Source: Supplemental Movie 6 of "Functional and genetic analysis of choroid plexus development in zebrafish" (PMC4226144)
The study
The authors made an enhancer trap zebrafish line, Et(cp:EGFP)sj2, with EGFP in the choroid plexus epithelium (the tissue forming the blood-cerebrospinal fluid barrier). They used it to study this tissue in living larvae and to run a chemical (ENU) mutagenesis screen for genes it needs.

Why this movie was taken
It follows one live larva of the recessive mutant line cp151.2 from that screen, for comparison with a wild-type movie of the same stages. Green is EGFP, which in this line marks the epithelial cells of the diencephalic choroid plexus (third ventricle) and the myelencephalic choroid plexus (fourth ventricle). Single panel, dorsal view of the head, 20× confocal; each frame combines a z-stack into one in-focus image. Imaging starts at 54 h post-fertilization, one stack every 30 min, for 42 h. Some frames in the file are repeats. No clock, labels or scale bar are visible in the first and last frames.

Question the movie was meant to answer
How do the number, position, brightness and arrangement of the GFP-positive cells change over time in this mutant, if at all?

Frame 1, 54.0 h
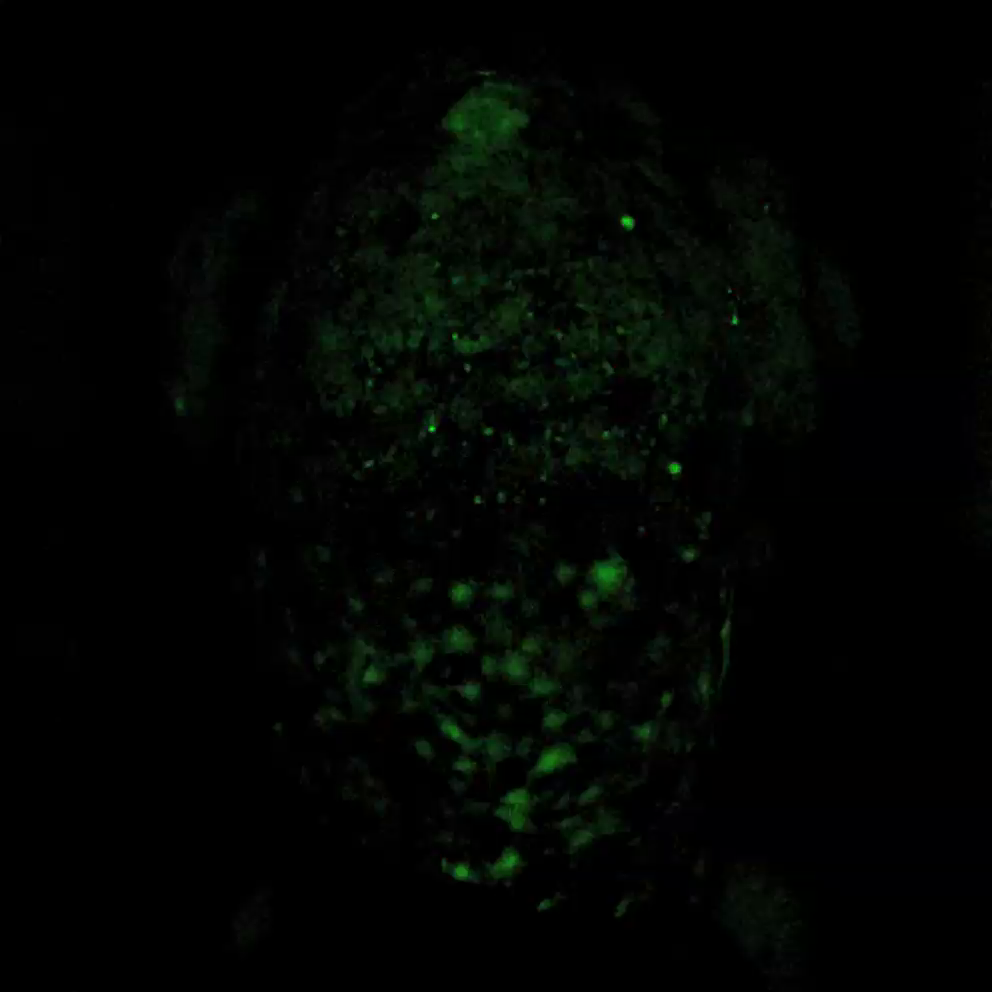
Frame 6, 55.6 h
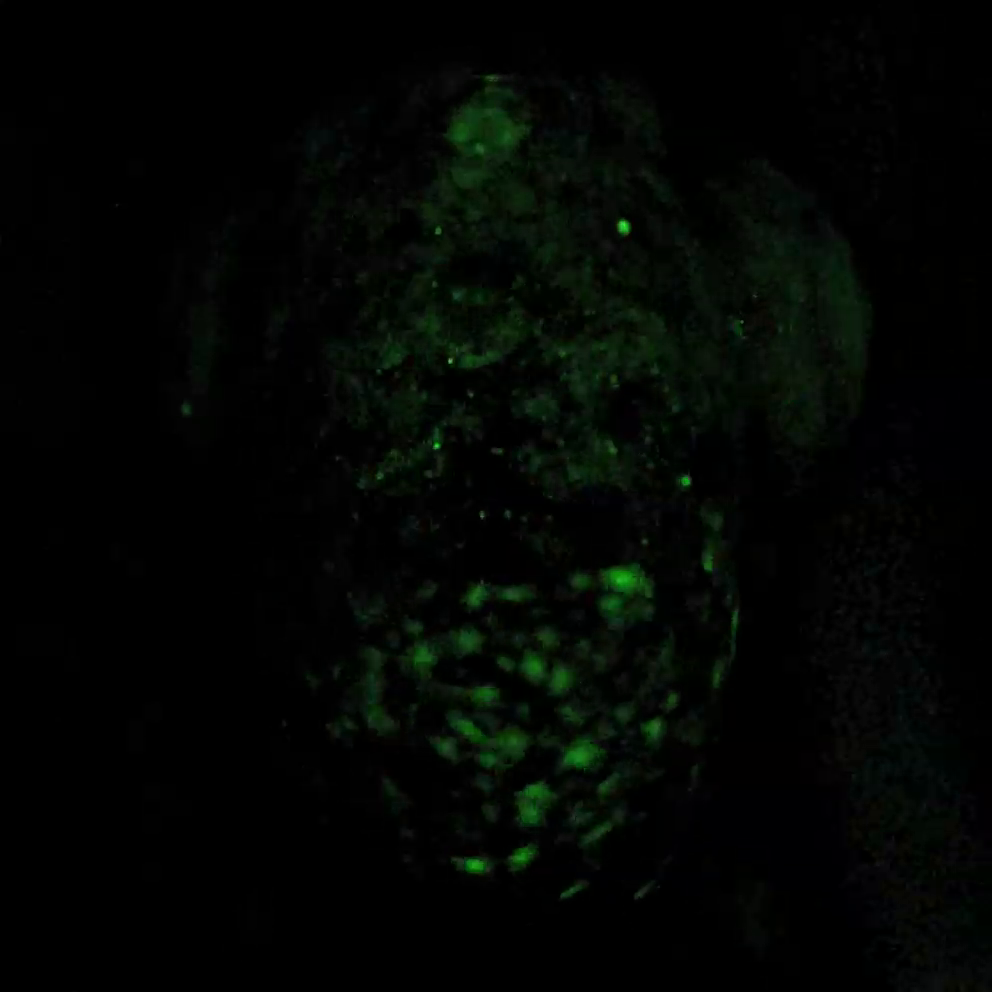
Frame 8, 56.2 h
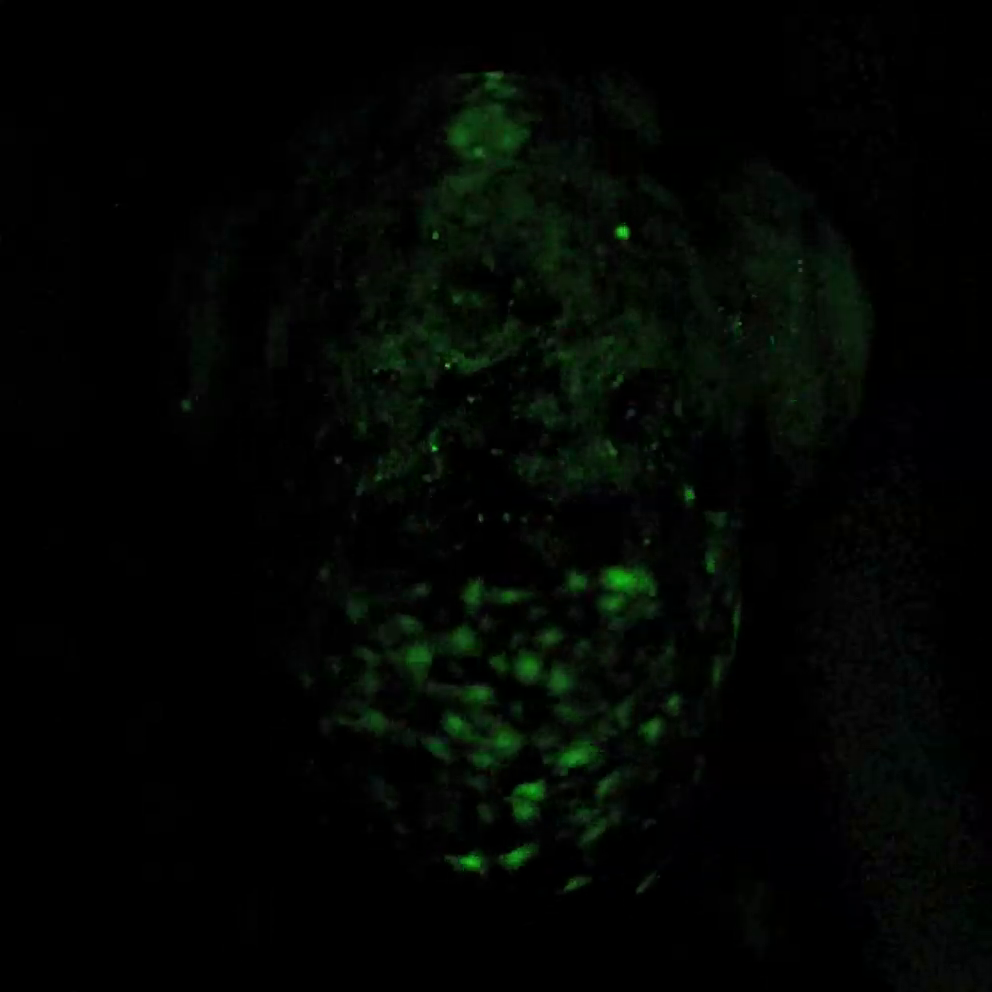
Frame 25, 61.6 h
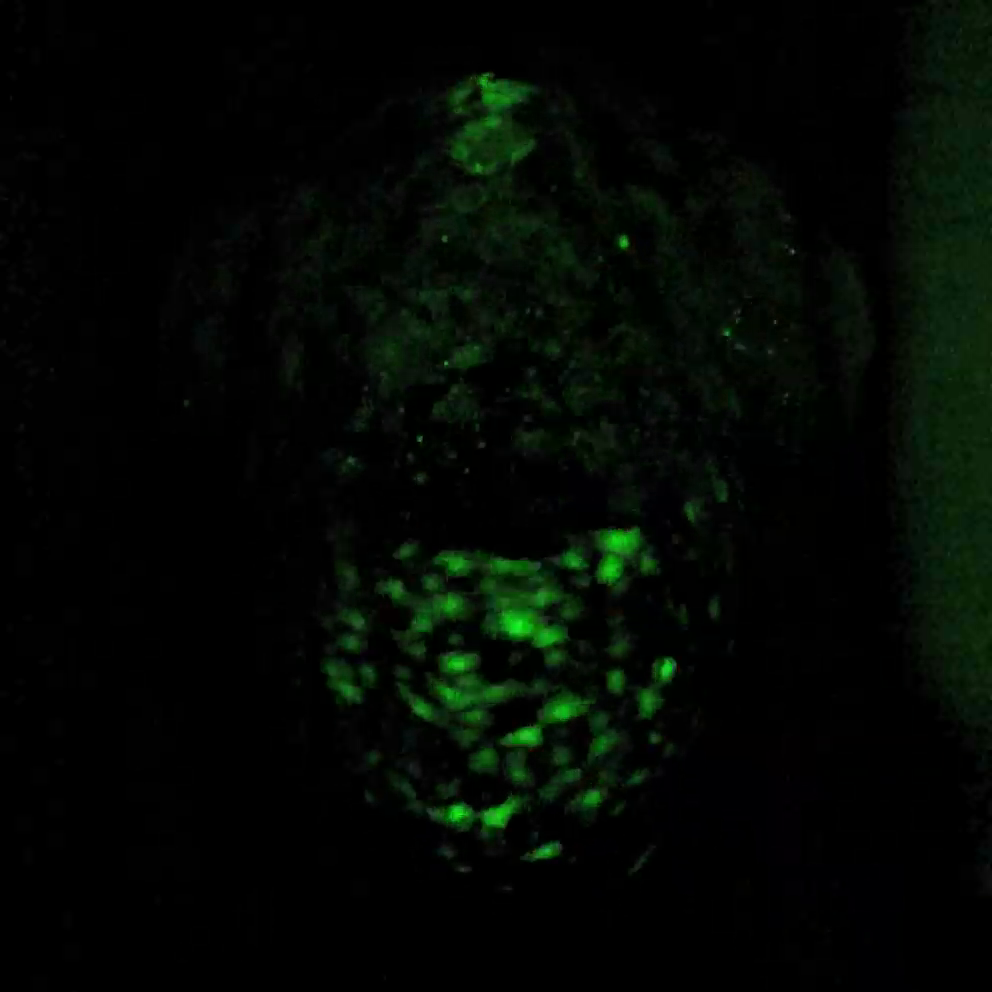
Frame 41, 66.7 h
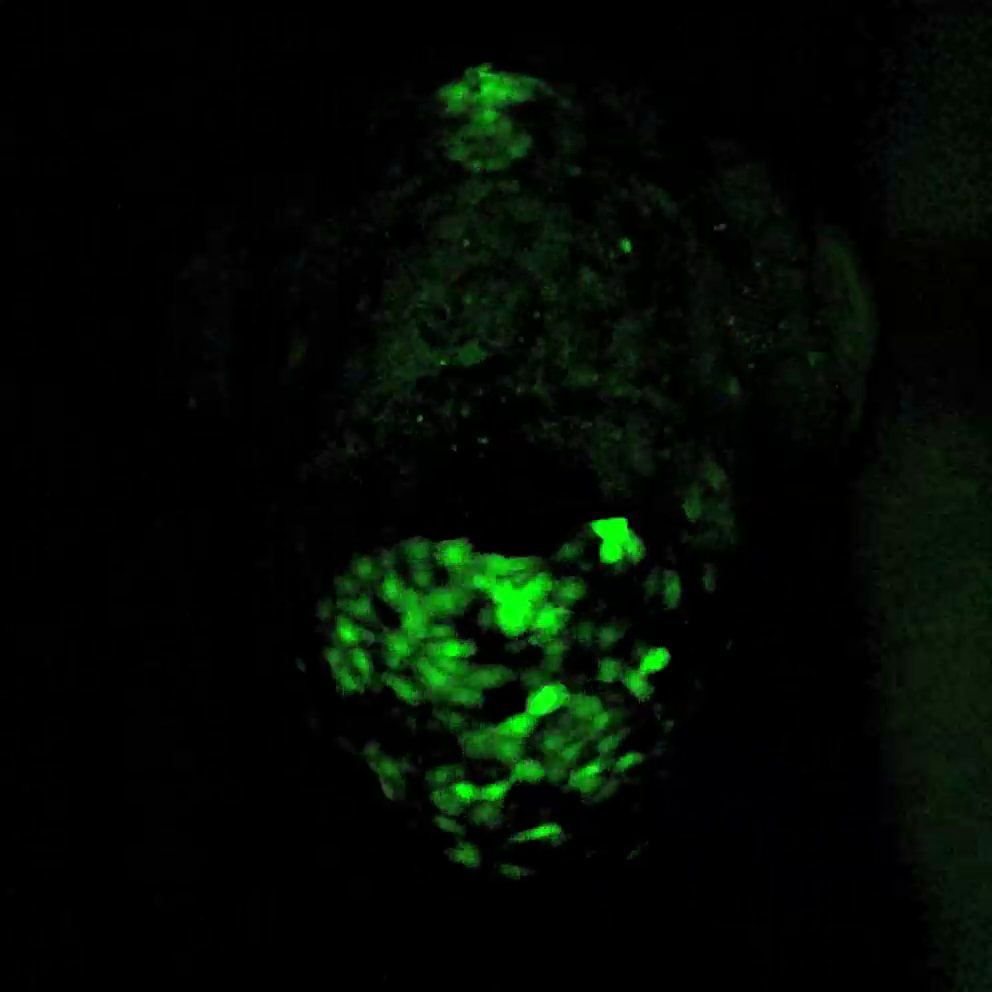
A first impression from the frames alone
Reporter accumulation and local joining proceed while midline gathering fails. Frames show EGFP rising strongly by about 72 h and scattered cells joining into a network, yet the outer flanks stay far apart to 96 h. The notes' wild-type comparison puts the normal field at about half its starting width by 72 h. The mutant therefore appears to separate reporter-defined identity and local adhesion from collective convergence. Inference: the affected gene may act in movement, roof mechanics or tissue size rather than in specifying the epithelium. The narrowing is already missing before most of the enlargement of the space in front, so swelling is not the obvious first cause.

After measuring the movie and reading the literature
Mutant choroid plexus brightens but stays wide
In the single fish filmed from this zebrafish mutant line, cells of the hindbrain fluid-making tissue turn on their green marker and join up, but the patch does not narrow as it does in normal fish, while dark space in front of it is already growing.

The tests that would settle cause (siblings, more mutants, 3D tracking, mosaics) cannot be run on these files. What follows rests on one cp151.2 larva.

The reader saw a hindbrain choroid plexus that turns on its reporter and knits together but stays wide. The pixels agree. Hindbrain signal rises about fivefold by 71-77 h, and about fifty patches merge even when the threshold follows local brightness, although 8% of the labelled area is saturated by 72 h and 24% at the end. The joined state is not evidence of healthy adhesion: from about 82 h the cells are full of round holes.

Measured from brightness, wild-type Movie 2 shrinks from 334 to 145 px while the mutant goes from 350 to 300. The wild-type fall depends on threshold, because dim flank cells drop out as the centre brightens. Following tissue motion instead, with a method that recovered imposed stretches, the mutant did not contract side to side in 9 of 9 settings (1.01-1.05) and wild-type Movie 2 did in 9 of 9 (0.83-0.97) by about 71 h. The sign is robust; the size is modest and uncertain. Three results cut against a special defect. Wild-type Movie 1 had contracted only 4-6% by that age, reaching 18% by about 94 h. All three other mutant lines opened also contracted little laterally by 71 h. And by brightness the mutant does narrow 24% by 88 h.

The reader's argument against swelling does not hold. The dark space in front of the plexus grows from about 42 to 110 px by 61.6 h, when the wild-type gap is still at the floor of the measure. Dye injection in the paper shows a broad, ill-defined cavity in cp151.2 at 3 dpf. A malformed ventricle roof holding the sheet wide is my preferred explanation, about 0.5, but it is inferred from timing. A defect in the plexus cells, or delay in a sick larva, remains open. Normal maturation is not shown either, since this plexus did not concentrate fluorescein.

The source paper already classes cp151.2 as normal GFP, small aggregates, expanded plexus and describes wild-type coalescence by 72 h. Earlier work reports lateral spreading of a GFP-positive plexus after Notch inhibition and small aggregates in mib mutants. What is left as new is a time course by axis in one larva. I score it low.

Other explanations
1. Cell-autonomous movement or adhesion defect with identity spared (reader), 0.2. For: reporter and front-back shortening go ahead. Against: untested; a stretched roof predicts the same; Figure 8O and text show no fluorescein concentrated in the cp151.2 plexus, so normal maturation is not shown.
2. Delay or general sickness, 0.2. For: wild-type Movie 1 has contracted only 4-6% by about 71 h and all 3 other mutants contract little; the paper proposes delay for two other lines. Against: the mutant widens at 90-96 h, when both wild types have narrowed.
3. Tilt, projection or threshold artefact, 0.1. For: pose jumps; wild-type narrowing by brightness is mostly loss of dim flanks; flow magnitude changes with settings. Against: sign of the difference holds in 9 of 9 settings, before either jump.
4. Degeneration: likely explains holes after about 82 h, too late for the 54-72 h difference; brain cell death onset listed as 4 dpf.

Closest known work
Nearest: PMC4226144 (source, opened), same mutant, 'normal GFP, expanded'; only kinetics are left as new. PMC2528000 (Bill 2008, passages opened): plexus cells coalesce at the midline by 4 dpf; DAPT from 50 hpf enlarges the labelled domain by lateral spreading with GFP retained. Same: GFP-positive plexus left wide. Differs: drug or morpholino, end points, other line. PMC2525818 (Garcia-Lecea 2008, opened): live coalescence on both axes at 48-144 hpf; mib mutants keep near-normal GFP-cell number (56 v 60 at 36 hpf) but form several small aggregates. Differs: known Notch lesion, earlier onset. PMC8786916 (wt1a, passages opened): opposite shape, narrower. PMC6395062 (roof formation, abstract only).

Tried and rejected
Fixed-threshold and 4SD widths in wild type after about frame 60: rejected, other brain signal enters the ROI. Automatic head width: failed, jumps with right-edge haze, so widths are relative to their own start and not head-normalised as the reader asked. Leading-edge positions in a check were dropped for a check. The first robustness run returned nothing, and was rerun as checks. Wild-type lateral contraction of 18% was not stable: 3-17% across settings, with long steps giving less. Rejected: 'half width by 72 h' as a measure of movement; 'narrowing missing before swelling'; lack of lateral contraction as specific to this line.

